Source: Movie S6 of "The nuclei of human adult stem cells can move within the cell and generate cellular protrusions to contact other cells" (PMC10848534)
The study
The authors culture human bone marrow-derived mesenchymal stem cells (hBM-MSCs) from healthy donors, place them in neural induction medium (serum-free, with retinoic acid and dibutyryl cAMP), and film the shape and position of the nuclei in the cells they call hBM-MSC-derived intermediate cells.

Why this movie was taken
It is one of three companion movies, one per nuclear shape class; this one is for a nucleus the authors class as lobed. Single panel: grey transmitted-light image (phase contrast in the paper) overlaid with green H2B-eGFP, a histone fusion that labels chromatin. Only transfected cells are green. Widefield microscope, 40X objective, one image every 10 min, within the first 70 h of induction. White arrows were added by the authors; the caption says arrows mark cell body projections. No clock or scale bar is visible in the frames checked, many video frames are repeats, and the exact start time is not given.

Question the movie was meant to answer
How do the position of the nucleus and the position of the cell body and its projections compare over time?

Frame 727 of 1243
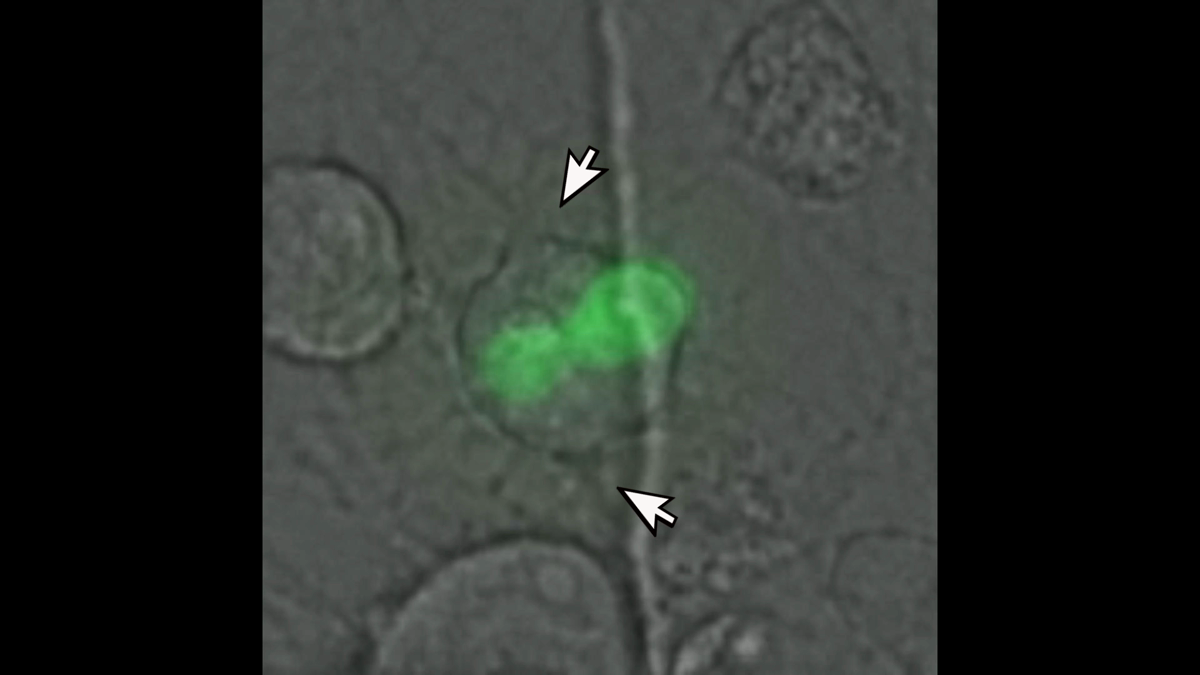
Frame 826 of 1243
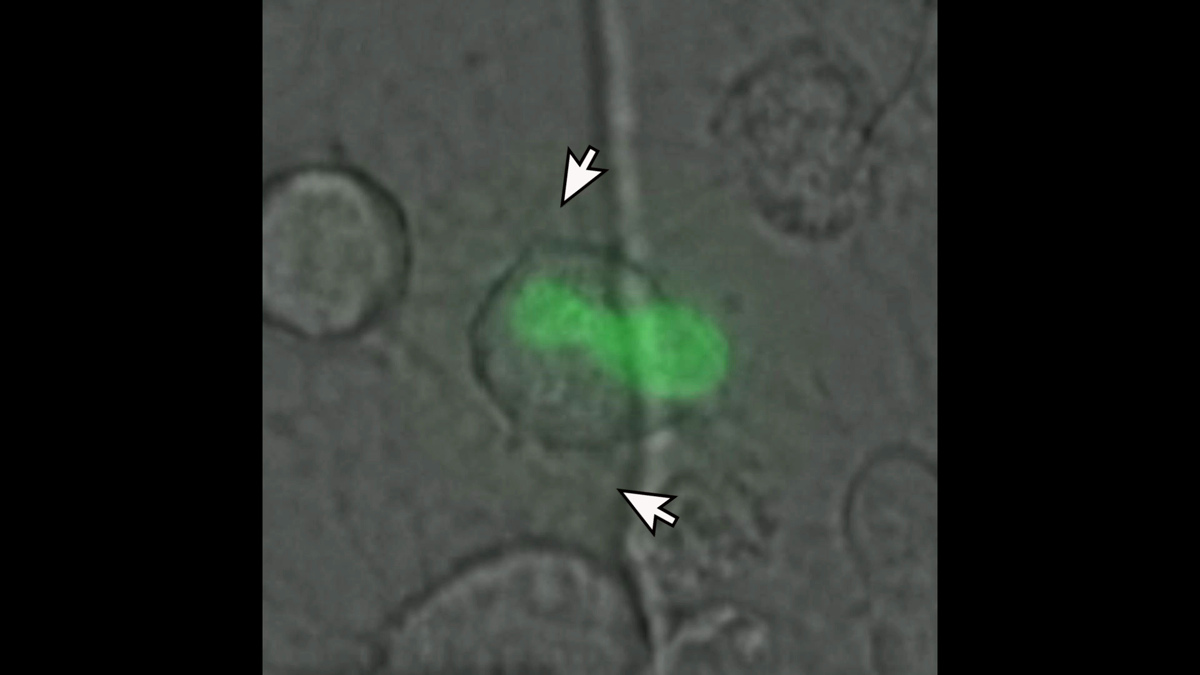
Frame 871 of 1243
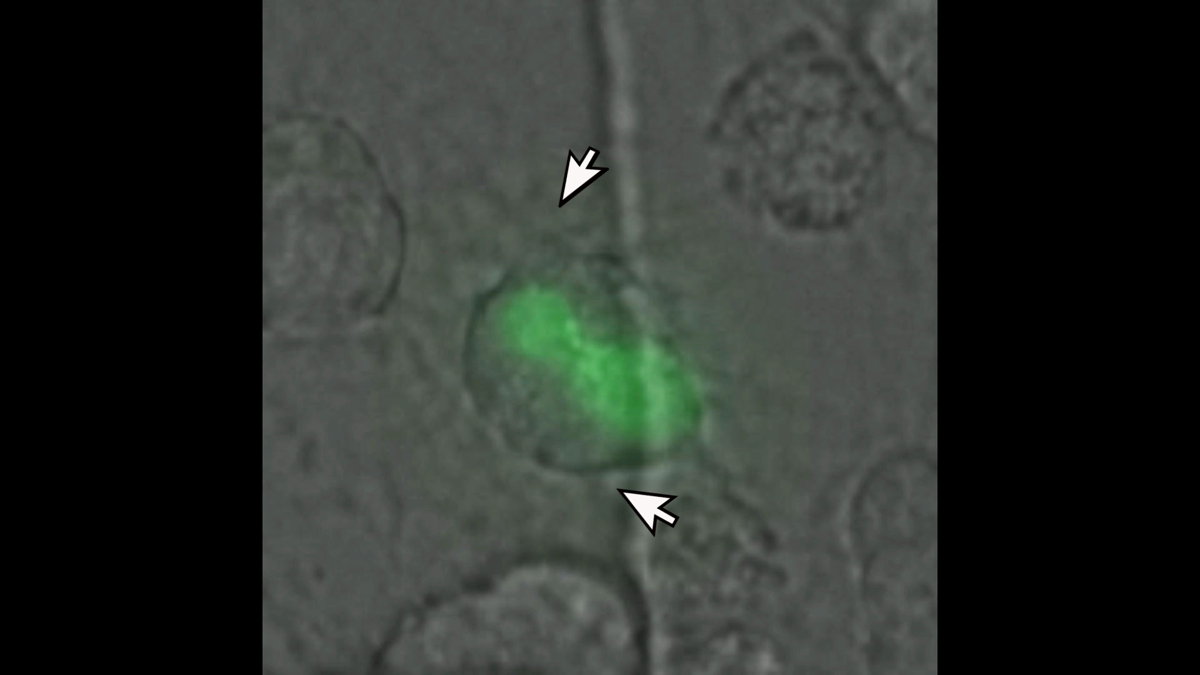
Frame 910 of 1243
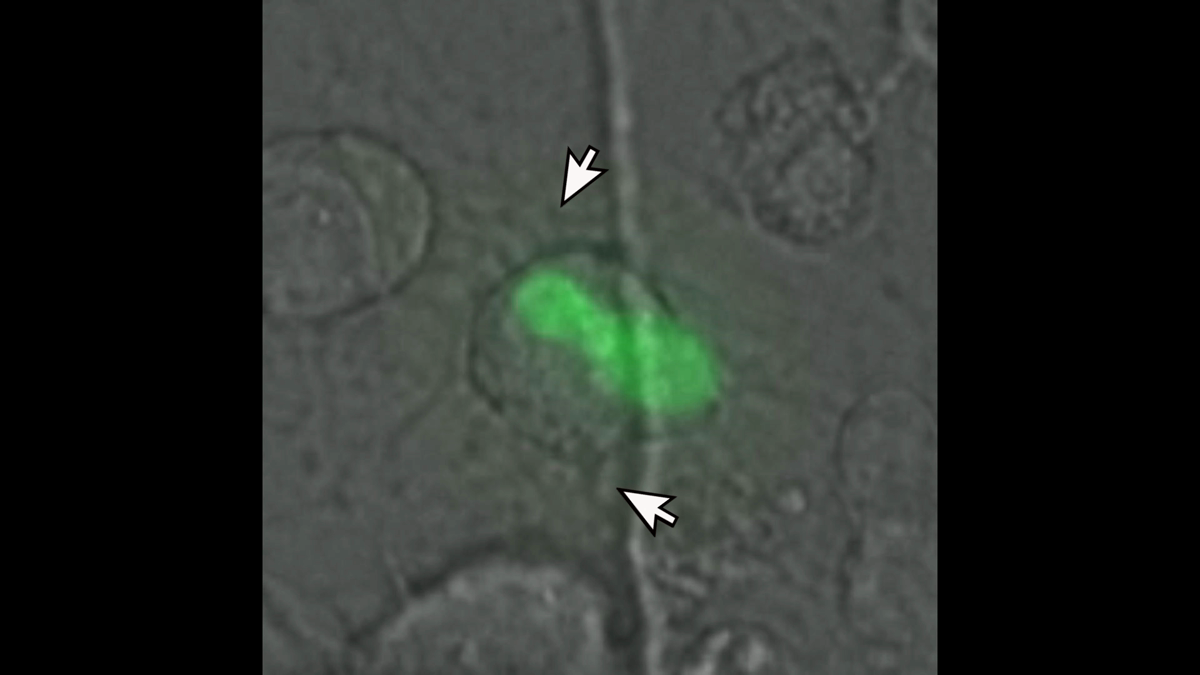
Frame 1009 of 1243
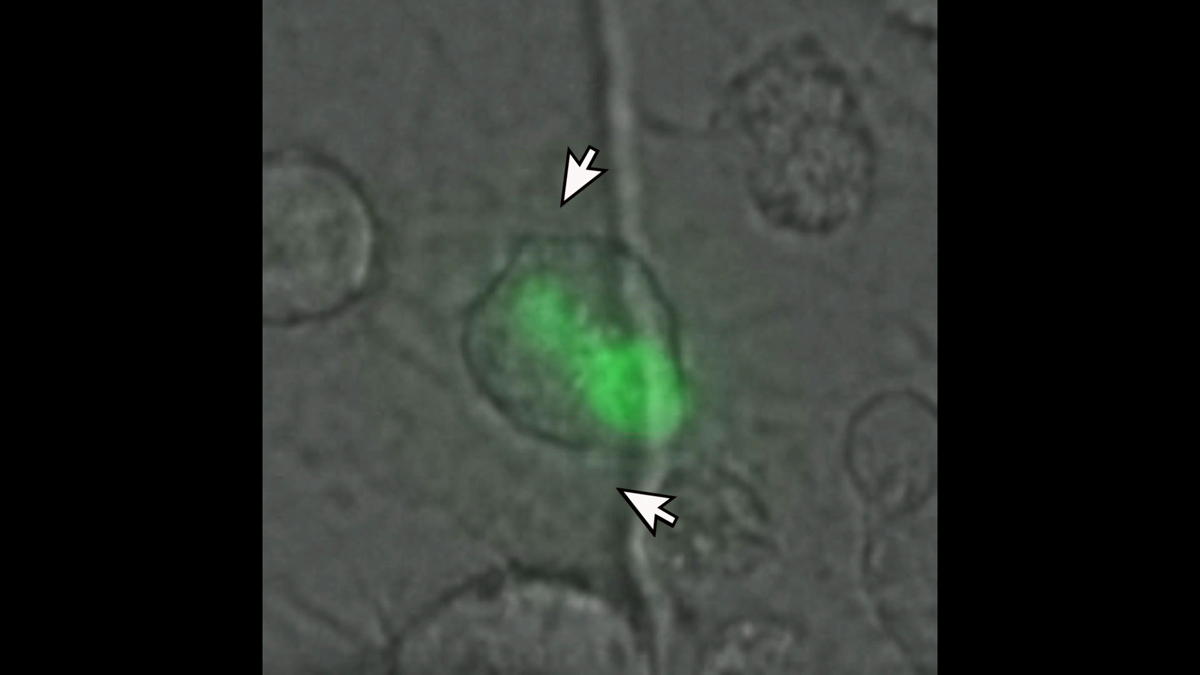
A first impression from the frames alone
Granules may cross the waist because the nucleus rolls about its long axis, carrying a perinuclear organelle cluster with it. Granules lie mainly in the notch facing the first projection at 427-602, overlie the bridge at 638-673, lie prominently on the other side by 709-815, and overlie the bridge again at 850-871 and 1063. Later they occupy one flank (1141-1169) and then the opposite one (1204-1240). The notes took the side changes as evidence against a structure fixed in one notch. A cluster attached to the saddle would also appear to change sides if the dumbbell rolled about its own long axis, a motion that a 2D silhouette hardly shows. If so, the nucleus has a hidden rotation and the waist could still be held by a centrosome or Golgi cluster. Organelles streaming over the thin bridge is the competing explanation.

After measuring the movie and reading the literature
Nucleus does not roll while granules shift sides
In one filmed stem cell, granules gather around the narrow waist of a two-lobed nucleus, but for about seven hours internal chromatin marks keep their place, so the nucleus does not turn over and carry the granules from side to side in that time.

The proposal is that granules change sides of the nuclear waist because the dumbbell rolls about its long axis, carrying a perinuclear cluster. What cannot be tested comes first: there is no organelle label, no z-stack, and 10 min between images, so what moves the granules is unknown. What can be tested is whether the chromatin turns over, and in the central part of the movie it does not. All this concerns one nucleus.

The granules are real but the side changes are overstated. They favour the notch facing the first projection in 29 of 29 images at 427-601. From 602 to 816 more lie over the bridge. A far-side patch is visible at 709 and 814, yet only 2 of 18 images at 709-815 favour that side. Across 427-1240, 19 of 131 do. Short exceptions exist at 880-1000 and 1063-1080, and the last 6 of 6 images are clearly on the other side. This fits a diffuse layer rather than one cluster crossing repeatedly.

A half-roll would turn the projected chromatin into its mirror image. With the symmetric part removed, the large lobe keeps its pattern in 42 of 42 images at 634-889, with grey signal regressed out or the fibre masked. The small lobe, tested separately, gives 42 of 42. A dark, nucleolus-like spot shifts about 6 px in a lobe about 106 px wide; Fig. 2 shows fibrillarin specks in each lobe. Granule side is unrelated to the chromatin pattern (rho 0.07). In a phantom a half-roll always reversed the sign, but a mark close to the axis tolerated 60 degrees of roll, so modest tilt remains possible.

Results against a simple no-roll reading lie outside that window. At 600-634 the small lobe does not match its later pattern (0.01, 5 images). At 890-1010 it gives 0.07, with a minimum of -0.88. At 1140-1204 the large lobe is positive in only 2 of 11 images, whereas the small lobe is positive in 11 of 11. The lobes disagreeing suggests separate deformation or chromatin change; roll is not excluded there.

In Movie S5 the bend of one tailed nucleus keeps its sign in 70 of 78 images; S13 and S14 could not test roll. The source figures opened and passages do not address granules or axial roll. Organelles lying between lobes are known from HL-60 cells (PMC516025). Local redistribution, with some help from focus and in-plane swing, is the ordinary and inferred explanation.

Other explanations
1. Roll of the whole nucleus with an attached cluster. For: attached granules would change sides; pattern match is poor at 600-634 and after 890. Against: 42 of 42 images in both lobes at 634-889; lobes disagree later. About 3% for a half-roll at 634-889; about 15% for some roll outside it.
2. Focus change. For: some frames differ in edge contrast by eye. Against: GFP sharpness does not predict side or bridge signal, though transmitted-light focus was not tested directly. About 35% as contributor.
3. In-plane swing exposing different cytoplasm. For: the flip at 1204-1240 comes with a change of nuclear angle and place. Against: offset from a cell centre set by eye does not predict side (rho -0.02 to -0.20). About 25% as contributor.
4. Centrosome or Golgi cluster at the waist without roll: no label, untested.
5. Chromatin pattern is an imprint of the bright fibre: tested and rejected, pattern persists with fibre masked, and in the small lobe. About 3%.

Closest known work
Nearest opened: PMC516025, retinoic acid-induced lobed nuclei in HL-60 cells; centrosomal region often surrounded by lobes, ER between lobes, nocodazole blocks lobulation. Same: organelles lie at the notch of lobed nuclei. Differs: fixed granulocytic cells, no dynamics. Left as new: only that, in one MSC-derived cell, waist granules shift while chromatin keeps its orientation; ordinary.
PMC9712539 (opened): same group; lobed nuclei with bridges and kidney-shaped nuclei moving rapidly around the cell; no roll or granules in passages found.
PMC10848534 (source, opened): same movie.
PMC4350100 (abstract only): lobulation after faulty nuclear reassembly at telophase.
Searches for nuclear rotation returned no paper on rolling of a lobed nucleus; this search matches words in titles and abstracts only.

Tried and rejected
- Dark-spot search by deepest pixel hit the edge of the search area; replaced by a difference-of-Gaussians finder with no edge hits.
- Plain mirror correlation is weak alone: the reference matches its own mirror at 0.75. The asymmetric part was used instead.
- Notch depth against granule side: rho -0.26, p=0.003; axis angle rho 0.28. Weak, and against a complete absence of any shape link.
- Cell-centre offset: no stable relation; one of four assumed centres gave p=0.02.
- Concave-side granules in S5 and S13: no consistent side.

